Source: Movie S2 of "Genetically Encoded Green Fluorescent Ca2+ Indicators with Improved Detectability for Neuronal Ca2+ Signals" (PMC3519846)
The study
The authors make new variants of the green calcium indicator G-CaMP by mutagenesis and test them in vitro, in HeLa cells, in rodent brain slices and in freely moving C. elegans, alongside the existing indicator G-CaMP3.

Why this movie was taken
It is the G-CaMP3 recording in the worm comparison; a companion movie shows a new variant. A first-stage (L1) larva of strain jqEx216 (wild-type N2 background) moves on an agar pad under a coverslip. The unc-4 promoter drives G-CaMP3 (green, brighter when calcium rises) and DsRed-Express-1 (red, reference for the green/red ratio) in the DA cholinergic motoneurons; overlapping green and red looks yellow to orange. Single panel: green, red and transmitted-light confocal images overlaid. Taken at 15 frames per second; the file repeats many frames, so its playback time may not be real time. The stage was moved by hand to keep the worm in view, so shifts in its position are not all its own movement. No clock or scale bar is known.

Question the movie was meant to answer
Does the G-CaMP3 signal in the DA motoneurons change while the larva moves freely, and if so, where and when?

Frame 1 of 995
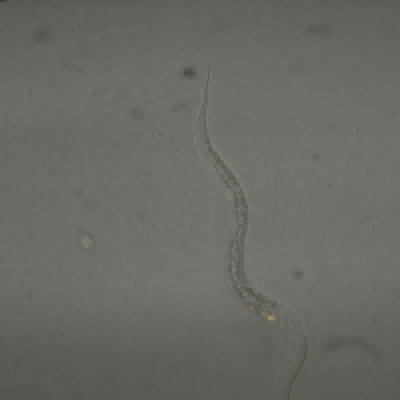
The system is the motor circuit of a newly hatched *C. elegans*, whose body bends are set by muscle contracting on one side while the opposite side relaxes. The DA motoneurons have cell bodies along the ventral cord and send processes to the dorsal side, where they release acetylcholine onto dorsal muscle. Other work ties them mainly to backward crawling, under command interneurons such as AVA. When a DA neuron depolarizes, calcium enters and G-CaMP3 should brighten relative to DsRed, so the experiment asks whether that ratio follows movement, and in which cells.

The larva holds alternating bends along its length, the posture of undulatory locomotion, though one frame cannot give its direction. Its fine, tapering tail and granular intestine are in view, and the clearer region beyond the intestine is probably the pharynx, with the head tip at or past the edge. The strongest reporter signal comes from a small cluster near the front of the intestine, probably anterior DA neurons and perhaps unc-4-expressing SAB neurons. Fainter spots along the same flank suggest that it is ventral. The cluster's mixed G-CaMP3 and DsRed signal shows both are expressed, with no obvious G-CaMP3 excess. Brightness differences between cells could reflect expression or focus, so this is only a starting point.

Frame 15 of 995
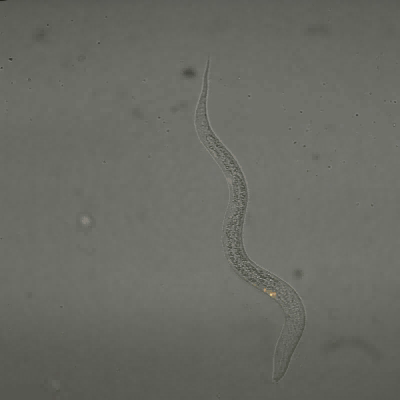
The larva is mostly holding its place rather than crawling. Free debris shifts by about the same amount as the neuron cluster and midbody, so the stage accounts for most of the displacement. Relative to the agar, the bends change only slightly and show no consistent travel in either direction. Dorsal and ventral muscle are therefore keeping the body bent without a clear propagating wave, so neither forward nor backward drive can be inferred.

The whole head is now in view, confirming the body axis. The bright cluster lies near the junction of pharynx and intestine, which fits the retrovesicular ganglion, where DA1 and the unc-4-expressing SAB neurons sit in other work. Fainter, probably DA, cell bodies along the same flank support a ventral assignment.

Those posterior cells fade in both G-CaMP3 and DsRed, which points to a focus change or slight body roll rather than falling calcium. The cluster keeps its mixed signal, with no convincing G-CaMP3 transient.

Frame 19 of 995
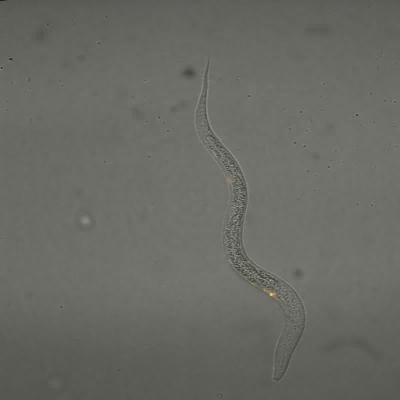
The larva is pausing: its bends, tail and head stay almost exactly where they were relative to nearby debris, so body-wall muscle is holding a posture without passing a wave along the body. That stillness gives no sign that the DA neurons are being driven through a backward-crawling cycle.

Several probable DA cell bodies become distinct again along the ventral flank, two over the posterior intestine and one behind the anterior cluster. Their signal is mostly DsRed with little G-CaMP3, so their return is not evidence of rising calcium; low G-CaMP3 fits low resting calcium, but also weak indicator expression. Because the body stayed sharp and still while they dimmed and came back, video compression now seems likelier than the focus change or roll I suggested earlier.

Within the cluster, one cell stands out with relatively more G-CaMP3 than its DsRed-rich neighbours. This may reflect higher calcium or different expression, and the change is too small and brief to call a transient.

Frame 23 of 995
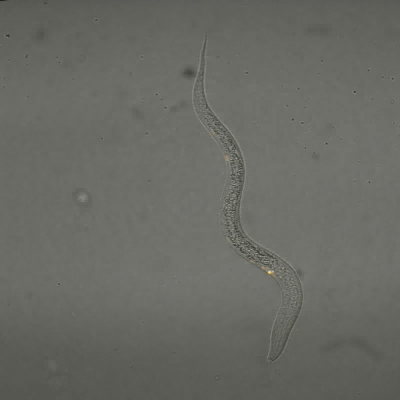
The larva's trunk is still braced in the same bends while its head makes a small exploratory movement. Measured against particles on the agar, which shift with the stage, the midbody and its labelled cells are almost stationary, but the head tip reaches slightly forward and swings toward the ventral side. Ventral head muscle is probably shortening under local head motor control. In other work most head motoneurons lie outside the DA class, so this swing says little about DA activity, and no wave has yet passed into the trunk.

The same cell in the anterior cluster remains the most G-CaMP3-rich, and it looks slightly brighter. Its persistence favours stable differences in expression or resting calcium over a brief transient, and small neighbours blending with it could explain the extra brightness. The posterior, probably DA, cells remain DsRed-dominated, with no visible rise in their G-CaMP3 share, as expected if backward drive is absent, though a small response could be missed.

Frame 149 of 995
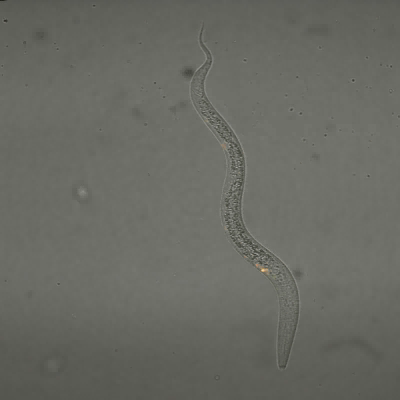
The larva ends its pause and begins to back up. Its head first straightens and sweeps dorsally, then swings back toward the midline while reaching forward. Late in the interval the head, anterior cluster and midbody cells all slip tailward past stationary particles on the agar. The tail tip barely moves as the thin tail behind the gut folds into a sharp new bend. Posterior muscle is probably starting a backward-crawling wave, which in other work begins at the tail and travels headward; passive buckling of the tail as the body pushes into it could add to the fold.

This is the first movement here that should recruit DA neurons, yet the posterior, probably DA, cells stay DsRed-dominated. The cluster's most G-CaMP3-rich cell looks, if anything, less G-CaMP3-rich, within earlier flicker. Activity may be only beginning, or calcium changes may be too small for G-CaMP3 to show in this overlay.

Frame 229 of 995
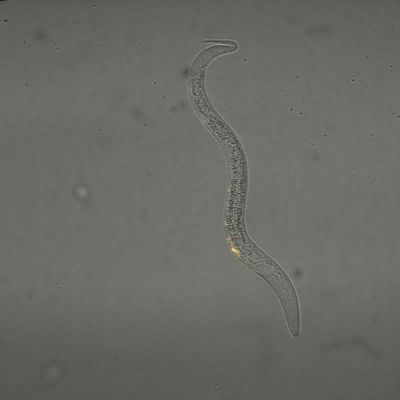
The larva is now crawling backward. The agar and its particles stay put while head, trunk and labelled cells slide tailward along the body's own track, so the bends shift headward relative to the cells, the wave expected when DA neurons are recruited. The posterior trunk curls progressively dorsally, probably by the dorsal muscle contraction that DA neurons drive. The slender tail lags and folds into a ventral hairpin, which makes the passive buckling I raised earlier likelier for that part.

The anterior cluster's brightest cell gains G-CaMP3 relative to DsRed, and two small ventral-cord cells behind it become distinct with a similar mix. The shift builds while backing continues, unlike the earlier flicker, and posterior cells remain DsRed-rich, arguing against a field-wide colour change. This is the first plausible calcium rise, in anterior, probably DA or SAB, cells, now at or near a dorsal bend. It is modest, and focus or cell overlap could contribute.

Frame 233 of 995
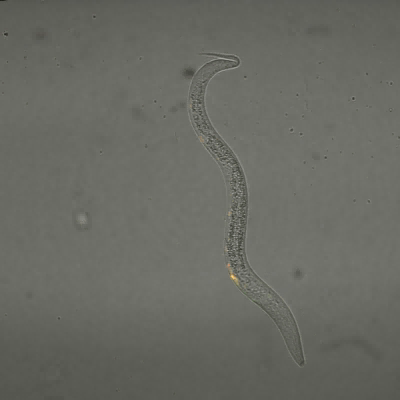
The larva is still backing up, slowly. Most of the displacement is stage movement, which also stretches the body along the scan. After allowing for this, the labelled cells slip only slightly tailward past nearby particles, and the folded end pushes a little farther out. The trunk bends hardly change, so this is a small part of a backward cycle rather than a new wave. The head tip swings dorsally as its ventral bend relaxes, probably under local head motor control.

The anterior cluster's brightest cell drops about a tenth in its G-CaMP3 to DsRed ratio, but this is because DsRed brightens while G-CaMP3 stays the same, in an image taken as the stage moved. That fits a change in focus or scanning better than falling calcium, so the modest anterior rise I suggested in the last note stays a candidate, neither confirmed nor cancelled. The posterior, probably DA, cells remain DsRed-dominated, with roughly half as much G-CaMP3 as DsRed, so backing has not yet raised their signal.

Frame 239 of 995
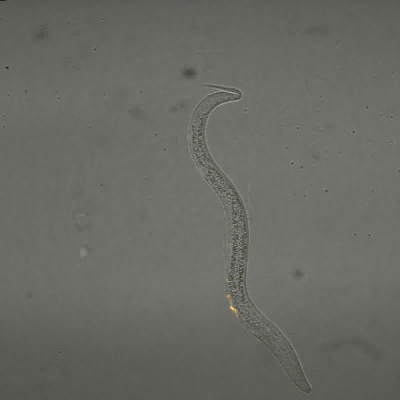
The larva is still backing, but only slightly: once the stage shift shared by the agar particles is discounted, the anterior cluster and nearby ventral-cord cells slip a short way tailward, while the folded tail hardly moves and the trunk keeps the same bends. Body-wall muscle is mostly holding posture, so any DA drive in this interval produces little new wave. The clearest active movement is at the head, whose tip pulls back and continues its dorsal swing, probably through dorsal head muscle under local motor control.

The anterior cluster stays bright in both reporters, with a G-CaMP3 to DsRed mix within its earlier flicker. The mid-body and posterior, probably DA, cells almost vanish in both G-CaMP3 and DsRed. A calcium fall should dim G-CaMP3 alone, so this loss more likely reflects compression, with focus also possible. With both signals missing, these cells' calcium simply cannot be judged here; their dimness is not evidence that they are silent.

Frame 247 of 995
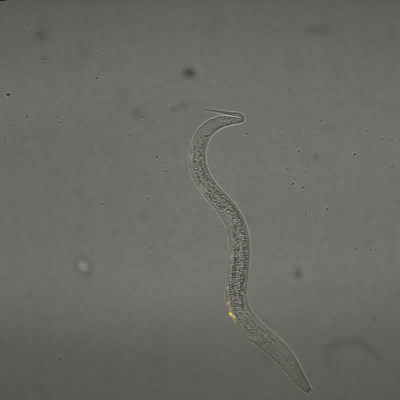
The larva keeps backing very slowly while its muscles hold nearly the same posture. Relative to agar particles, which record the stage shift and the stretch it causes during scanning, the head tip, anterior cluster and nearby ventral-cord cells all slip slightly tailward. The folded tail edges a little farther out. The trunk bends barely change, and the head's dorsal swing has stopped, so any drive from DA neurons in this interval is producing only a small part of a backward wave.

Mid-body and posterior, probably DA, cells reappear faintly along the ventral flank, first one and then others, with both reporters present and DsRed still dominant. Their return together with fine body texture after a briefly blocky image supports compression as the cause of the earlier loss, rather than calcium. The cluster's brightest cell looks slightly more G-CaMP3-rich while its neighbours stay DsRed-rich. That shift is within its earlier flicker, so it does not establish a calcium rise tied to backing.

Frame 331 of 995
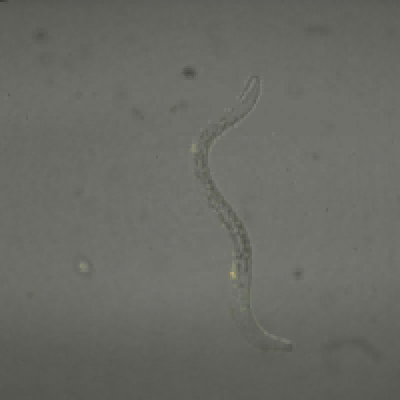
The larva is now backing up in earnest and gradually speeding up. With the agar particles stationary, the head, anterior cluster and ventral-cord cells all slide tailward, the cluster by about two body widths. The dorsal bend stays nearly fixed on the agar while body passes through it, so the wave travels headward along the animal. Behind it, a new ventral bend forms near the tail, while the head curls dorsally. DA neurons probably drive the dorsal contraction; in other work a newly hatched larva has only DD, DA and DB motoneurons in its ventral cord (PMC12393719), so what shortens ventral muscle is not reported here.

The two posterior, probably DA, cells now gain G-CaMP3, the one nearer the tail first. That cell goes from about half as much G-CaMP3 as DsRed to clearly more G-CaMP3 than DsRed once it is past the dorsal bend. The leading cell climbs from about half to about equal as it rides through the bend apex, with its DsRed roughly steady until the last, heavily compressed image. The anterior cluster gains only about a fifth. This uneven, tail-first change is what rising calcium in successive DA cells would give, although two faint cells are thin evidence for an order.

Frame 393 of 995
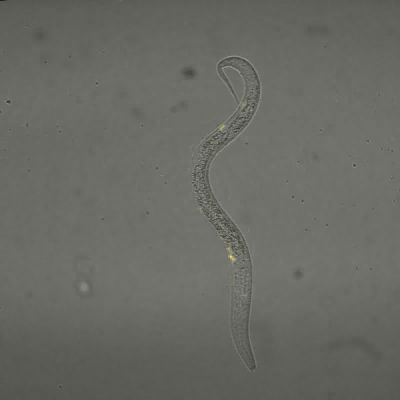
The larva keeps backing, quickly at first and then slowing, as the wave continues headward along its body. The anterior cluster slides tailward by about one and a half body widths past stationary agar particles, while the dorsal bend holds its place. The ventral bend behind it deepens, and the head's dorsal curl relaxes until the head is nearly straight. The late lengthening at the head also includes a stage shift.

The leading posterior, probably DA, neuron now shows the strongest candidate calcium response so far. As it leaves the dorsal bend, its G-CaMP3 climbs from about equal to DsRed to about 1.6 times it, while DsRed changes little. The next labelled cell toward the tail is also G-CaMP3-rich, at about 1.3 times DsRed for most of the interval. The anterior cluster stays DsRed-weighted and the gut keeps its neutral tint, so a field-wide colour change is unlikely, and steady DsRed argues against focus or roll. Calcium is therefore probably raised in both posterior cells. The signal outlasts the bend apex; in other work DA axons run forward (PMC1079822) along the dorsal cord, so the leading cell could be driving muscle in the dorsal bend just ahead, or slow indicator decay could delay it.

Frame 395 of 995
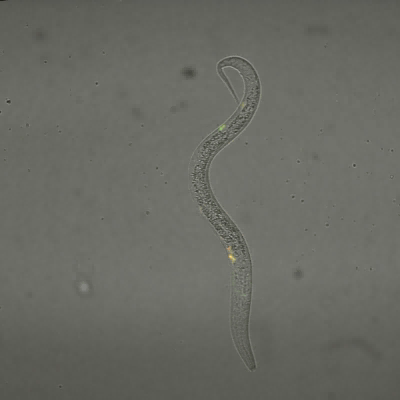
The larva hardly moves over this very short interval: its labelled cells, bends and head keep their places relative to the agar particles, so muscle is holding the posture reached at the end of the last backing stroke, with no measurable new wave.

The posterior, probably DA, neuron just behind the dorsal bend remains G-CaMP3-dominated, while the anterior cluster keeps its DsRed-rich mix. Fine gut texture and the midbody outline sharpen as compression eases, yet the neuron's high G-CaMP3 share survives, so a compression artefact is less likely and calcium probably remains raised. The spot now resolves into a strongly G-CaMP3-rich anterior part and a more mixed posterior part. These could be two neighbouring cells or one cell with its two reporters slightly offset, so the signal may not come from a single neuron as I assumed. The next labelled cell toward the tail looks slightly more G-CaMP3-rich, but within its usual flicker.

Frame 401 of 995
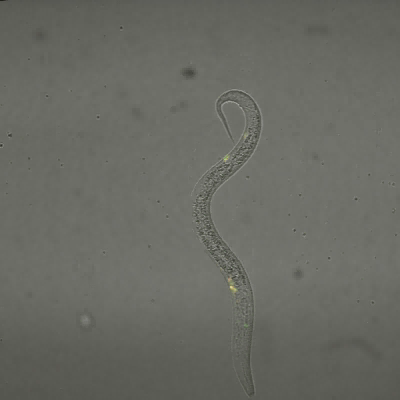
The larva is still backing slowly: after subtracting the stage movement recorded by the agar particles, its posterior cells slip slightly tailward and the anterior cluster less so. The dorsal bend stays fixed on the agar while body passes through it, a small advance of the backward wave. The tail now slides around its ventral fold, so it is following the body's path rather than only buckling. The head tip draws back more than the trunk, though scan compression from the stage shift may add to this.

The posterior, probably DA, neuron behind the dorsal bend still carries more G-CaMP3 than DsRed, but its ratio dips by about a quarter in an image taken while the stage moved. Much of the dip is DsRed brightening, with G-CaMP3 only slightly lower, so it is poor evidence that calcium is falling. The anterior cluster moves the other way, gaining a little G-CaMP3 share, which argues against a field-wide shift. A small G-CaMP3-rich spot in the pharyngeal region is brighter than before; it could be the unc-4-expressing pharyngeal neuron I5 (PMC1079822), an SAB process or autofluorescence.

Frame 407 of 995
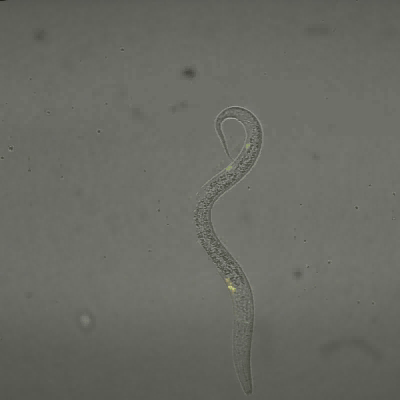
The larva keeps backing slowly. Once the stage shift recorded by the agar particles is removed, the anterior cluster and both posterior, probably DA, cells slip a short way tailward. The dorsal bend and the top of the ventral tail fold stay fixed on the agar. The tail tip slides farther around that fold until it meets the trunk, which supports the tail now following the body's path. Muscle is thus adding another small piece of the backward wave, while the head tip swings slightly ventrally.

The posterior cell behind the dorsal bend recovers its full G-CaMP3 excess, about 1.6 times DsRed, before both reporters dim together in the final blocky image, where it still holds about 1.4 times DsRed. The next cell toward the tail is at a similar ratio. The brief dip in the last note was therefore not a decline, and calcium in both posterior cells probably remains raised. The anterior cluster's front cell reaches about equal G-CaMP3 and DsRed, a possible start of its own rise, though compression makes this step uncertain. The pharyngeal spot weakens only in that last image, so its fading says little.

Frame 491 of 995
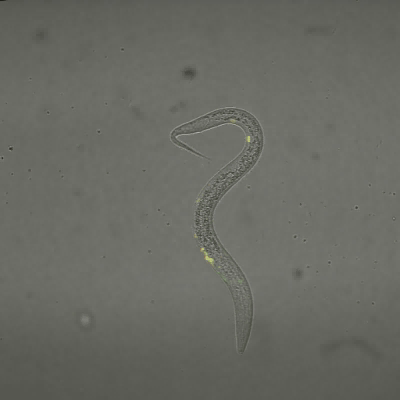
The larva resumes steady backing, gaining speed as muscle passes the wave headward. Against stationary agar particles, the anterior cluster slides tailward by about two body widths through nearly fixed dorsal and ventral bends, and the two posterior, probably DA, cells ride around the ventral bend. The rear trunk extends while the tail tip lags in a sharpening fold, so passive buckling again fits the tail better than the path-following I favoured in recent notes.

The G-CaMP3 pattern now shifts toward the head. The leading posterior cell holds about 1.5 times as much G-CaMP3 as DsRed early on, then drops to about 1.1 as it enters the ventral bend. Meanwhile the cluster's front cell wavers, then ends with slightly more G-CaMP3 than DsRed as it nears the dorsal bend, and a ventral-cord cell behind it rises from about 0.7 to 1.1. Opposite changes in the same images cannot come from a field-wide shift, so calcium is probably falling in the posterior DA cells and rising in anterior DA or SAB neurons, as a headward-moving wave of activity would give. In other work A-class neurons are local oscillators for tail-to-head waves (PMC5780044).

Faint G-CaMP3-rich spots and a thin ventral line ahead of the cluster also strengthen, possibly SAB processes, which run forward in other work, so the pharyngeal spot is probably a real structure.

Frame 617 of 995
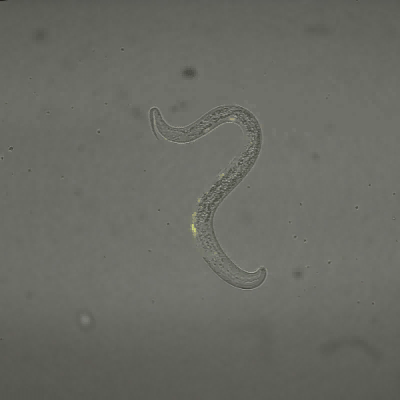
The larva completes another stretch of backing, quickest at first and nearly stopped by the end. The anterior cluster slides tailward by about two body widths past stationary agar particles, into the apex of the dorsal bend. A new dorsal bend forms in the rear trunk, while the slender tail stays folded ventrally. The head keeps curling dorsally after the trunk slows, probably under its own motor control.

The anterior cells now reach their highest G-CaMP3. The cluster's front cell peaks at about 1.2 to 1.3 times as much G-CaMP3 as DsRed on the way to the apex, with G-CaMP3 brightening while DsRed stays steady, then eases toward equal as backing slows. A ventral-cord cell behind it climbs to about 1.4. Over the same images both posterior, probably DA, cells keep losing G-CaMP3 share, the rear one to about 0.7 and the leading one to about 0.9. Rising calcium in anterior DA or SAB neurons and falling calcium in posterior ones is the likeliest reading, since a display change would move all cells one way. Neither posterior cell rises with the new rear dorsal bend, so local bending alone does not predict their signal. The spots ahead of the cluster travel with the body, supporting a real structure, and weaken late.

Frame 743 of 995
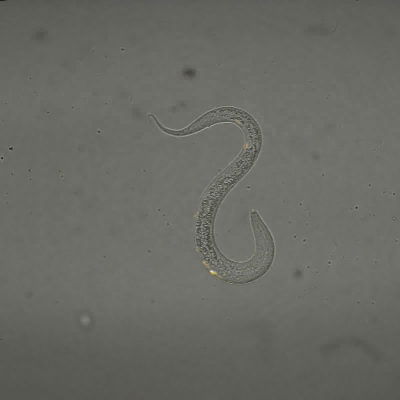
The larva reverses and crawls forward: soon after the interval begins its backing ends, and after a slow start the anterior cluster slides about two and a half body widths headward past stationary agar particles, fastest at the end. The trunk follows its own track through nearly fixed bends, so the wave now travels tailward along the animal. The head extends its dorsal curl into a deep leading bend, while the folded tail is drawn out straight, as expected of a passive tail pulled from in front. In other work AVB and the B-type motoneurons drive this gait, with DA neurons less active.

Every labelled cell loses G-CaMP3 relative to DsRed. The cluster's front cell falls from about equal to about 0.8, its DsRed steady, the ventral-cord cell behind it from about 1.4 to 0.8, and the posterior, probably DA, cells to about 0.6. The gut and agar keep the same tint, so a display shift is unlikely, and falling calcium as backward drive ends fits best. The faint G-CaMP3-rich spots ahead of the cluster also fade. The cluster stays within the dorsal bend while losing G-CaMP3 share, so its calcium probably follows crawling direction more than local curvature, although slow indicator decay would also spread the fall over many images.

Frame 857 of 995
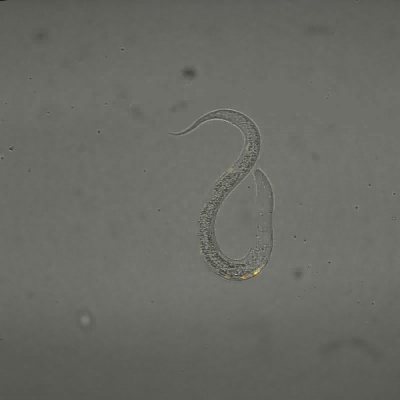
The larva drives forward, then stalls as its head closes on its own trunk. The anterior cluster slides about two body widths headward past stationary agar particles, almost all of it in the first half of the interval, while the dorsal and ventral bends hold their place and the tail is drawn along the track. Muscle is therefore still passing a tailward wave at first, and ventral head muscle probably unrolls the deep dorsal curl. After progress stops, the head tip bends dorsally again toward the trunk's dorsal side, ending a fraction of a body width short of it. The stall therefore comes before any touch and is better read as a pause in forward drive than as a response to contact.

The cluster's front cell ends a little below its starting ratio, at about 0.75 to 0.8, with DsRed-richer neighbours that decline slightly too. The posterior, probably DA, cells stay at about half as much G-CaMP3 as DsRed. These low values persist through both the run and the stall, which fits DA calcium remaining low once backward drive has ended. The leading posterior cell looks mixed only in the final image, where residue of the old head outline shows heavy compression, so this is not a calcium rise.

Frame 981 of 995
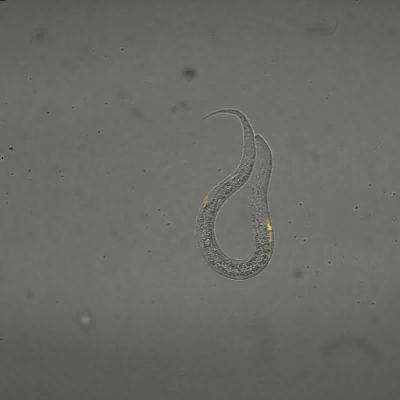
The larva's head tip touches the dorsal side of its own rear trunk early in the interval, and the larva then resumes forward crawling without backing away. Contact therefore triggers no avoidance response here. The anterior cluster slides about two body widths headward past stationary agar particles, slowly at first, fastest midway. Muscle is passing the wave tailward through a nearly fixed dorsal bend, and the tail is drawn along the track. The head first straightens, probably by ventral head muscle, and slips along the rear trunk before its tip curls dorsally against it again.

The cluster's front cell drifts from about 0.8 to about 0.7 times as much G-CaMP3 as DsRed as it leaves the dorsal bend, and stays there. A further small fall in calcium would fit, but focus or cell overlap could contribute. The posterior, probably DA, cells return to a DsRed-rich mix once compression eases, supporting my doubt about their last brightening. No G-CaMP3 rise accompanies this forward run, consistent with little backward drive to these neurons.

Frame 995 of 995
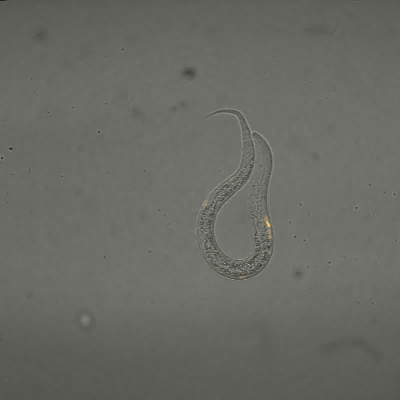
The larva is still crawling forward, slowly. Against stationary agar particles, the anterior cluster and the labelled cells behind it all slip headward by about a quarter of a body width or less, while the dorsal bend stays fixed. Muscle is thus adding a small piece of the tailward wave, drawing the tail tip along the track. The head tip edges farther along the rear trunk and stays against it, with no backing response.

The cluster's front cell keeps its mixed signal, about 0.7 times as much G-CaMP3 as DsRed, beside DsRed-richer neighbours. The midbody and leading posterior, probably DA, cells end slightly less DsRed-rich, but unlabelled gut granules briefly take on similar tints, so compression flicker is enough to explain this.

Over the whole movie, every labelled cell that can be followed starts DsRed-rich, gains G-CaMP3 during sustained backing and is back near its starting ratio in forward crawling. The posterior cells rise and fall before the anterior cluster does, so the G-CaMP3 signal does report movement, mainly backward drive, rather than each local bend. One animal and one backward bout cannot show how general this is.

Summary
The larva crawls by bending alternately dorsally and ventrally. In other work, AVA drives DA neurons during backing, and they release acetylcholine onto dorsal muscle.

By frame number (repeats make seconds unreliable), the larva held its trunk posture to about frame 120, then backed until about frame 620, with slow stretches, as the trunk slid tailward through nearly fixed bends and the slender tail folded. From about frame 630 it crawled forward. It stalled near frames 805–860, before its head touched its own trunk at about frame 865, and then went forward again to frame 995.

All four labelled sites that can be followed, probably DA cells and, in the anterior cluster, perhaps SAB cells, began DsRed-rich, became G-CaMP3-rich during backing and returned near their starting ratio in forward crawling. The leading posterior cell's G-CaMP3 to DsRed ratio went from about 0.45 to 1.6 and back to 0.5. The anterior cluster's front cell went from about 0.6 to 1.2–1.3 and back to 0.7.

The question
Yes: the G-CaMP3 signal changes while the larva moves, mainly with backing. The two posterior cells rose first (about frames 280–390), stayed G-CaMP3-dominated to about frame 460, and declined while backing continued. The anterior cluster and a ventral-cord cell behind it rose later (about frames 400–520), peaked near frames 520–600 or slightly after, and fell around the switch to forward crawling. No clear rise accompanied forward crawling.

Calcium is the likeliest cause. The strongest rises came from G-CaMP3 while DsRed stayed much steadier, gut and agar kept their tint, and posterior and anterior cells moved in opposite directions at the same time (frames 407–617). The companion G-CaMP6 movie shows the same pattern, a posterior cell going from about 0.4 to 2 and back. Brief changes in single images, such as frames 233 and 401, are stage movement, focus or compression. Limits remain: one animal, one backward bout, display values rather than raw ratios, overlapping cells, and no calcium-insensitive control.

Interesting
1. The G-CaMP3 rise appears at the posterior cells before the anterior ones, and the posterior cells fall first. That is the order expected if DA neurons act as local oscillators for tail-to-head waves, as A-class neurons do in other work (PMC5780044). Confidence is moderate for the order and low for the mechanism, from one bout. Imaging all DA cells over many backward cycles, with and without AVA, would test it.

2. The signal follows crawling direction better than local curvature: the cluster loses G-CaMP3 at the switch to forward crawling while still inside the dorsal bend, and posterior cells do not rise with the new rear dorsal bend. The leading posterior cell also peaks behind, not within, its dorsal bend; its forward-running axon may drive muscle ahead of the cell body, or slow indicator decay may delay the signal. Yet in other work A-type neurons also oscillate during forward crawling (PMC3182168), so small responses could be missed here. Confidence is moderate. Raw ratios against curvature and direction, with a faster indicator, would separate these.

3. The larva makes deep ventral bends (frames 393–491), although newly hatched larvae have only DD, DA and DB motoneurons in the ventral cord (PMC12393719). One model makes ventral muscle spontaneously active and inhibited through DD neurons (PMC3240509). The bends are certain, the mechanism unseen. Imaging ventral muscle after DA or DD silencing would test it.

